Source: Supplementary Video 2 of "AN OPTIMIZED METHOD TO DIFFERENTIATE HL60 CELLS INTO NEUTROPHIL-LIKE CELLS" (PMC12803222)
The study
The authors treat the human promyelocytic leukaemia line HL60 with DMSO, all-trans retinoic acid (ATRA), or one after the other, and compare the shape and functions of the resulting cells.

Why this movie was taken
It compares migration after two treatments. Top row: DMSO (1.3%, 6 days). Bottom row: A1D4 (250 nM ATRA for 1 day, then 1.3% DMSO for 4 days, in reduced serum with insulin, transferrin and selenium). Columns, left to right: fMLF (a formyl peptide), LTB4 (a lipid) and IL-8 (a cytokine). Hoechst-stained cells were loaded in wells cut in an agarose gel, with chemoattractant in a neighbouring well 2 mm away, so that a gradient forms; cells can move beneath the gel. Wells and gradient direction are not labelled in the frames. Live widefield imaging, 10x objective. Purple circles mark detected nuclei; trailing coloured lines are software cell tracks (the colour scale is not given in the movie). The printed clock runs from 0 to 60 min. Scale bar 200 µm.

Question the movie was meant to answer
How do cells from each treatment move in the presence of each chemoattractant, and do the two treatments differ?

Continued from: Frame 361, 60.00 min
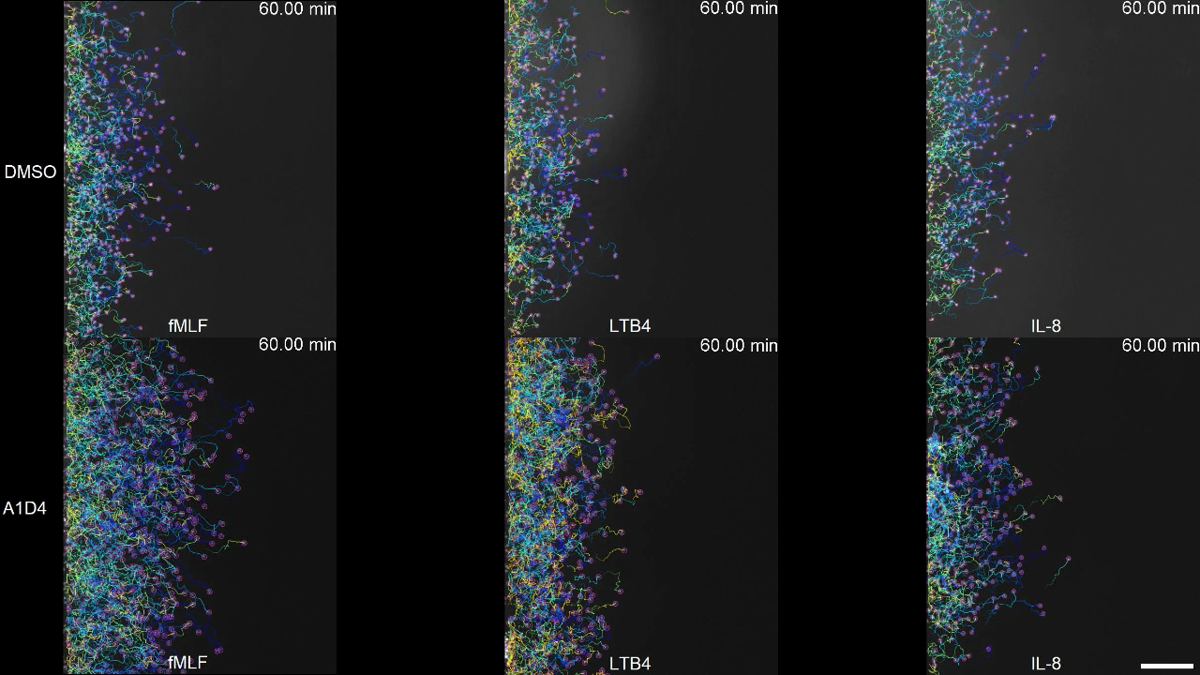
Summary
Differentiated HL60 cells leave a crowded edge, probably beside their well, and crawl beneath agarose. In neutrophils, Gi-coupled receptors for fMLF, LTB4 and IL-8 bias Rac-driven actin growth at the front while myosin II contracts the rear; here only Hoechst-stained nuclei and their tracks are seen. At 0 min, A1D4 cells already outnumber DMSO cells under fMLF and LTB4, while both IL-8 groups are sparse. By 15 min, cells of both treatments enter continuously, A1D4 most densely under LTB4. Leaders typically advance at 6-13 µm/min, the fastest at about 16 µm/min, and reach increasingly depends on holding a heading: some run straight, others veer, loop, stall or briefly retreat, and several recover. A1D4 cells under fMLF pull ahead from about 37 min. At 60 min, fronts lie at roughly 725 µm (A1D4) and 590 µm (DMSO) under fMLF, 585 and 465 µm under LTB4, and 550 and 490 µm under IL-8. Cells of both treatments are still motile.

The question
The movie answers partly. Cells of both treatments move outward under all three attractants, and cells that turn back toward the entry on average head outward again over the next 7.5 min in all six fields. Momentary persistence alone would not do that, so an outward bias is likely, but crowding behind the cells could supply it as well as attractant. A1D4 cells enter in greater numbers, strikingly under LTB4 and fMLF (0-30 min) and later, more modestly, under IL-8, where they also pack near the entry. They reach farthest under fMLF (45 and 60 min). Well-separated A1D4 cells crawl slightly faster there (median about 10.7 against 9.4 µm/min), but not under LTB4 (7.9 against 8.1) and barely under IL-8 (9.5 against 8.9). These fMLF advantages may not generalise: in the study's companion fMLF movie, DMSO cells reach as far as A1D4 cells by 60 min, and their population spreads deeper. Fronts also started unevenly, and A1D4 changed serum and supplements as well as inducer; serum replacement alone can raise FPR1 and chemotaxis in a related line (PMC6090850). Without a no-gradient control, matched loading and medium, or gradient measurement, the movie cannot separate better chemotaxis from readier emigration.

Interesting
1. *Recruitment and reach separate.* Under LTB4, A1D4 cells are most numerous yet trail those under fMLF. Cells ahead of the crowd gain about 58 µm outward per 7.5 min early (7.5-15 min) but only about 20 µm late (45-60 min), while still crawling at about 9 µm/min, so steering weakens more than motility. BLT1 may trigger entry better than it sustains direction, or secreted LTB4 or crowding may blur the gradient. The pattern is clear; the cause is uncertain. Imaging a tracer gradient at matched density, with and without an LTB4-synthesis inhibitor, would test this.

2. *Steering lapses, then recovers.* The long-time A1D4 fMLF leader meets a neighbour, retreats about 40 µm and then heads outward again (52-60 min); others veer or stall and resume. In HL60 cells, myosin II makes a strong rear deaf to new receptor input, while weakly polarized cells can be reoriented (PMC8595366), so lapses may mark moments of weak polarity. I am fairly sure of the turning, not the mechanism; live Rac or myosin reporters alongside nuclear tracking would show it.

3. *IL-8 cells share a slant.* From about 22 min, roughly four in five A1D4 cells beyond the entry drift to the same side, as do about seven in ten DMSO cells. Such agreement suggests a gradient tilted to the well edge rather than lost steering, so outward distance understates their travel. I am confident of the drift, less of its cause; imaging a tracer gradient, or rotating the wells, would test it.

